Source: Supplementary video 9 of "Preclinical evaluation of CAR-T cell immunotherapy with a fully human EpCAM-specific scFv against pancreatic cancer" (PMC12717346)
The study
The authors make human T cells carrying a chimeric antigen receptor (CAR) against the surface protein EpCAM, and test them on pancreatic cancer cells in 2D culture, spheroids, patient-derived organoids and mice.

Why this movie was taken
It belongs to the mixed-spheroid assay. EpCAM-positive BxPC-3 pancreatic cancer cells (GFP, green) and EpCAM-negative hTERT-HPNE normal pancreatic ductal cells (RFP, red) were mixed 5:1 and left to form a spheroid in an ultralow-attachment well; green and red overlap looks yellow. Effector T cells, with no fluorescent label described, were then added at 4:1 to target cells. This is believed to be the well with control (untransduced, no CAR) T cells; the frames do not name the T cell type, and file and video numbers may not match. Single panel, merged bright field, GFP and RFP, Incucyte imaging every 4 h from 0 to 3 days (printed clock). Scale bar 600 µm.

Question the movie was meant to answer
What happens over three days to the green and red cells of a mixed spheroid in the presence of these T cells?

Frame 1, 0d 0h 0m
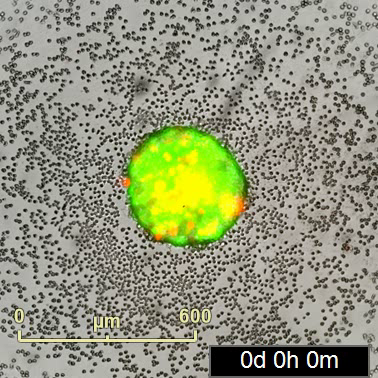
BxPC-3 cancer cells and hTERT-HPNE ductal cells, denied a surface to grip, have adhered to one another and formed a compact spheroid about 400 µm across. GFP marks the EpCAM-positive cancer cells, which make up most of the mass, as expected from the 5:1 mix. RFP marks the EpCAM-negative HPNE cells, which lie in patches: a large central cluster overlapping GFP, smaller groups elsewhere, and a few at the rim where RFP stands almost alone. In this projected view the overlap probably means the two cell types lie above one another, not that single cells carry both reporters.

The small, round, unlabelled cells around the spheroid are most likely the added T cells. A T cell kills only after contact and recognition, then releases perforin and granzymes. A CAR would supply recognition of EpCAM; untransduced cells, believed to be used here, have only their native receptors, so any killing would have to be alloreactive or nonspecific. The assay therefore asks how far either population is lost without CAR targeting.

At time zero, the T cells are mostly single and dispersed, with some already against the spheroid edge, probably by settling. The spheroid is smooth-edged and brightly fluorescent, with no sign of attack.

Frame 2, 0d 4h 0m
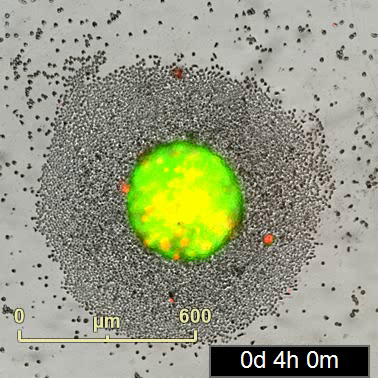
The T cells have gathered around the spheroid within four hours, packing into a dense disc roughly 1 mm across and leaving only scattered cells beyond it. Four hours is too short for division to explain this crowd, so it comes from redistribution. Most likely the cells settled and slid down the curved floor of an ultralow-attachment well, which also holds the spheroid at its lowest point. T cell crawling or chemokine attraction could add to it, but neither is needed, so crowding is not evidence of target recognition.

Contact is now extensive, yet the spheroid keeps its size, its smooth edge and bright GFP, so the cancer cells show no detectable loss. The central HPNE cluster also persists. A few RFP-positive cells or fragments now lie among the T cells, while the RFP-rich bulge at one rim has flattened. Some HPNE cells may have detached, being weakly held at the surface, or loose ones may have been carried in; T cell killing is possible but not shown.

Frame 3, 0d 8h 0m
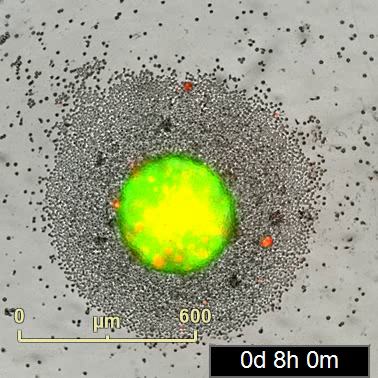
The T cells are packing more tightly, and some are sticking to one another. Their disc has narrowed by roughly 4-7%, while several small dark clumps have become clearer within it. Continued settling explains the narrowing, and clumps probably reflect T cell-to-T cell adhesion; in other work, activated T cells aggregate through LFA-1 binding ICAM-1 (PMC6143661). Dead cells or debris could look similar, so clumping does not show that the T cells have recognised a target.

The BxPC-3 cells still form an intact, GFP-bright sphere of almost unchanged diameter, so eight hours beside T cells has caused no detectable loss. The spheroid has no anchorage and has shifted some 45 µm since 4 h. Within it, the central HPNE patches have merged into a more continuous RFP-rich area, while separate groups persist nearer the rim. HPNE cells may be sorting inward through stronger mutual adhesion or contractility, though brighter RFP, a shift in focus or rolling could also fill the gaps. Two detached HPNE cells or clusters remain among the T cells, one near the spheroid and one at the outer bed, both still fluorescent, which argues against rapid killing there.

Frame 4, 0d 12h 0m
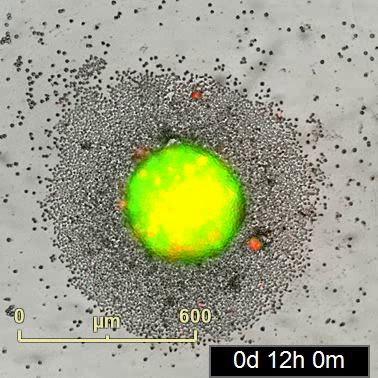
The unanchored spheroid is wandering within the T cell bed without shrinking or breaking up. It has moved back about 40 µm over part of the path it took in the first eight hours, so this is to-and-fro movement, not settling toward one place. Plate handling, fluid movement or pushing by the crowd could cause it. BxPC-3 cells still hold a smooth, GFP-bright mass roughly 400 µm across, so twelve hours of T cell contact has produced no detectable cancer cell loss.

HPNE cells still fill a broad central RFP area, while their smaller groups have changed arrangement. Cell sorting could do this, but so could rolling of the spheroid, which weakens the case for inward sorting.

The T cell disc has almost stopped narrowing, so T cell settling is probably near its end. Both detached HPNE clusters have nevertheless moved some 45 µm farther in, which suggests that these heavier aggregates are still sliding down the well or being carried by the crowd. Some dark T cell clumps have faded or moved, suggesting loose adhesion. One clump now touches the inner HPNE cluster, whose persistent RFP gives no sign of killing.

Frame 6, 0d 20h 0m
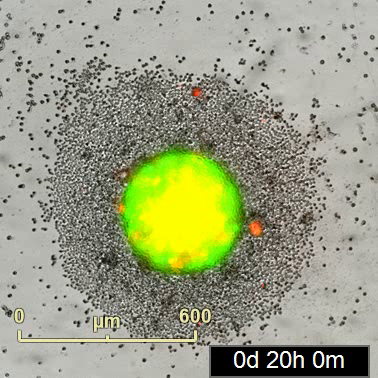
BxPC-3 and HPNE cells have begun to enlarge the spheroid. It stayed near 400 µm across through 12 h and has now reached about 420 µm, a 4-5% gain that amounts to roughly 15% more volume if it is still spherical. The rim stays smooth and GFP stays bright despite another drift of nearly 30 µm. Net proliferation is a likely cause, though slight flattening or entry of T cells could add to it. Twenty hours of T cell contact has caused no net loss of the mass, although scattered deaths offset by division would be missed.

HPNE cells remain well represented, and their RFP area has broadened step by step as patches that stood apart at 12 h joined the central mass. Groups near the rim kept roughly their places, so rolling alone is a poor explanation. The largest detached HPNE cluster has also grown larger while staying bright, which suggests that reporter accumulation or cell growth contributes alongside any sorting. Because the overlap signal looks saturated, its area is not a cell count. A faint RFP-positive clump at the rim has dimmed and slid along the edge, so it may be dying cells or debris.

T cells keep their dense bed. Their clumps shift and become slightly more numerous, without a clear activated, expanding response.

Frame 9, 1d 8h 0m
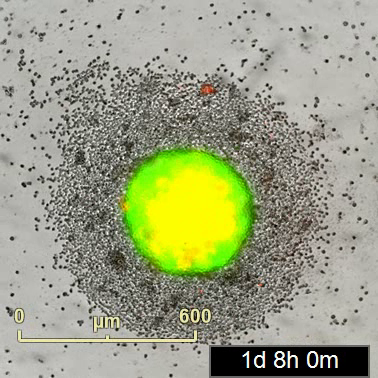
BxPC-3 and HPNE cells are still adhesive, and the spheroid has taken up the largest detached HPNE cluster. The cluster touched its edge by 24 h, overlapped the rim by 28 h, and can no longer be told apart by 32 h. Cadherin-based adhesion probably holds it there, while drift of the spheroid and crowding helped bring them together. In projection it could still lie above or below the mass, but its RFP stayed bright up to contact, so killing is a poor explanation for its disappearance.

The spheroid has kept enlarging at a fairly even pace, from about 420 µm across at 20 h to 435-440 µm. One small cluster adds too little volume to explain this, so net proliferation of BxPC-3 cells, HPNE cells or both is likely; slight flattening or T cells entering the mass could contribute. Bright GFP out to the rim shows that the cancer cells have not been visibly depleted over 32 h.

The T cell bed is slightly wider and looser-edged, with a few darker clumps, perhaps from motility, displacement or local adhesion. Expansion is not demonstrated.

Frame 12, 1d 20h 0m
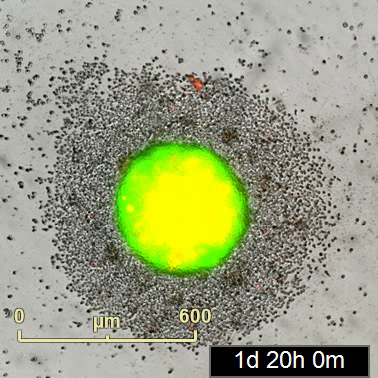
BxPC-3 cells remain GFP-bright across the spheroid at 44 h, and it is still expanding behind a smooth edge. Its diameter has risen from about 440 to 450 µm, some 8% more volume if it is still roughly spherical, so growth is slower than before. Net proliferation is the likely cause, although flattening or T cell entry could contribute. Size alone does not exclude killing: the study's other two mixed wells have swollen at least as much by this time while losing most of their bright GFP. The retained GFP and even outline are what argue against effective killing here, and they cannot exclude scattered deaths.

HPNE cells also persist, with RFP across most of the core. Small HPNE groups that lay at one rim brightened and moved stepwise to some 45 µm inside the projected outline. They may be burrowing in or being overgrown by neighbours, but the core RFP area has approached the opposite rim, so a slight roll is at least as likely.

A detached HPNE cluster at the outer T cell bed has shifted about 40 µm and become elongated while staying bright, so its loss of compactness is not evidence of killing. The T cell bed has loosened a little at one edge, without clear expansion.

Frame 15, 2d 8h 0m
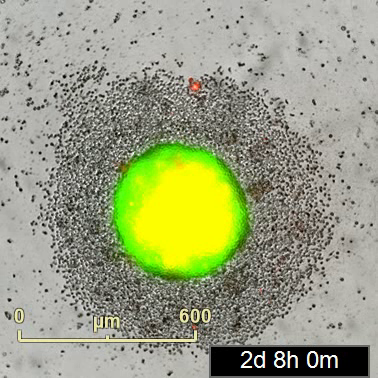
BxPC-3 cells are still adding to the spheroid, but slowly. It is about 455-460 µm across, up from 450 µm, and most of the gain comes in the last four hours, so the step is barely above measurement error. Its intact outline and bright GFP still show no net killing after 56 h.

HPNE cells hold a broad core rather than retreating from the surface. The small groups near one rim did move stepwise to lie deeper, one from about 25-35 to 60 µm inside the outline and one blending into neighbouring RFP signal. RFP on that side has retreated slightly, but on the opposite side it lies as close to the rim as before or closer. The average distance from core to rim is essentially unchanged. A one-sided shift like this fits a slow roll of the spheroid better than general inward sorting, although BxPC-3 cells could have overgrown those few surface groups.

The detached HPNE cluster has drawn most of itself back into a round mass while staying bright, with a small satellite still attached. Cohesion or contraction could do this; early death is not excluded. T cell clumps have faded or shifted, one reaching the spheroid edge without visible damage there, and the bed has not expanded.

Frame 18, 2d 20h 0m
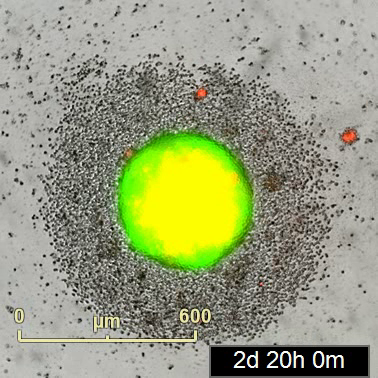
BxPC-3 and HPNE cells still survive at 68 h in the spheroid, but its growth has nearly levelled off. It is about 455-470 µm across, within measurement error of the last note, with bright GFP and an intact edge. Slower proliferation in a crowded, diffusion-limited mass is a plausible cause, though deaths balancing divisions would look the same.

A bright, compact HPNE cluster enters from outside the field at 64 h and moves about 125 µm toward the T cell bed by 68 h. It did not bud from the spheroid in view; it probably slid down the well's curved floor. The other detached cluster also stays bright and is some 60 µm nearer the spheroid, partly because the spheroid drifted toward it.

The HPNE core keeps its share of the projected spheroid and its distance from the rims, so neither inward sorting nor overgrowth is evident in this interval. One T cell clump with faint RFP has rounded up and separated from the spheroid edge; it may include dying cells, but the spheroid edge there is undamaged.

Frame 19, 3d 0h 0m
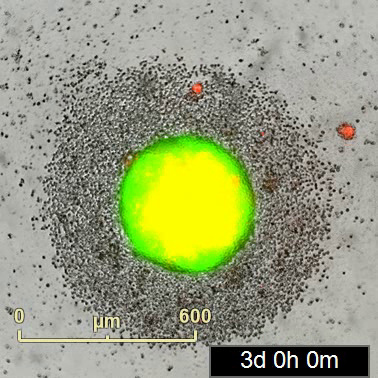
BxPC-3 and HPNE cells end the assay as one intact, fluorescent spheroid, with no growth beyond measurement error in the last four hours. It is still about 455-470 µm across, has drifted only about 10 µm, and keeps bright GFP and a smooth edge. The HPNE core holds its outline and its distance from the rims.

The two detached HPNE clusters stay bright and compact. The one that had slid in by 125 µm moves only about 15-20 µm and stops short of the T cell bed; the other shifts about 20 µm away from the spheroid. The faint RFP clump at the rim now looks like a ring of fragments, probably dying cells or debris, beside an undamaged edge.

Over three days the spheroid gained roughly 45-60% in volume, if still spherical, with neither population visibly depleted. The study's other two mixed wells swelled at least as much, yet had lost essentially all bright GFP by 56 h while RFP persisted. Retained GFP, more than size, therefore marks cancer cell survival here, and fits T cells lacking a CAR. Slowed growth would need a well without T cells to detect.

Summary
BxPC-3 cancer cells and HPNE ductal cells, given no surface to grip, held together as one spheroid about 400 µm across. Unlabelled cells, most likely the added T cells, were dispersed at 0 h. By 4 h they had crowded into a dense bed around it, probably by sliding down a curved well floor. Killing needs recognition as well as contact, so crowding alone is not attack; the study's other two mixed wells formed a similar bed.

Through 12 h the spheroid wandered within the bed but kept its size, smooth edge and bright GFP, while HPNE patches began merging into a broad central RFP area. It then enlarged, to about 420 µm by 20 h, 435-440 µm by 32 h and 455-470 µm by 60-72 h, growing more slowly with time. Net proliferation is the likely cause. One detached HPNE cluster was apparently taken up by 32 h. The RFP core stayed broad; its later shift toward one side fits a slow roll. The T cell bed loosened slightly, without demonstrated expansion, and small clumps shifted within it. Possible deaths were limited to faint RFP in small clumps at or near the rim.

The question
In the presence of these T cells, both populations persisted for three days. The GFP-bright BxPC-3 mass stayed intact and the spheroid gained roughly 45-60% in volume, if still spherical; HPNE RFP remained broad and bright. Compare 0d 0h and 0d 12h with 0d 20h, 1d 8h, 2d 8h and 3d 0h.

The movie clearly shows no gross destruction of either population. Saturated overlap signal prevents cell counts, and projection could hide scattered deaths balanced by division. The study's other two mixed wells give the contrast: bright GFP faded over the first two days and was essentially gone by 56 h, RFP persisted, and the mass still swelled to about 490-500 µm. GFP loss, not size, is therefore the readout of cancer cell killing, and this is the one well of the three that keeps its GFP, as expected for untransduced T cells. Wells without T cells are still needed to show any slowing of growth.

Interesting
1. HPNE cells may sort toward the centre early, as patches merged by 20-32 h. Confidence is low to moderate, because rising RFP and rolling also contribute, and after about 20 h the average distance from RFP core to rim changed little. In the two wells that lost GFP, HPNE cells came to occupy the rim, so living BxPC-3 cells may normally hold the surface. Confocal or light-sheet imaging with nuclear reporters, with and without cadherin or myosin inhibition, would test this.

2. Spheroid growth paused for about 12 h, was fastest from 12 to 24 h, then slowed progressively. Slowing as inner cells run short of nutrients is known from other spheroids (PMC7455028); death balancing division, or T cell restraint by cytokines or nutrient competition, could also explain it. The slowing is fairly certain, its cause unknown. Wells without T cells, plus EdU, caspase-3 and hypoxia staining, would separate these.

3. Small detached HPNE clusters stayed bright outside the spheroid, one among the T cells for nearly the whole movie. Mutual adhesion may protect these non-cancer cells from anoikis, and the T cells may not recognise them. A similar cluster stayed bright in a well that lost its GFP, as expected if EpCAM-negative cells are spared. Confidence is low to moderate, as RFP can outlast early death. Live caspase and membrane-integrity dyes, with HPNE clusters cultured without T cells, would test it.

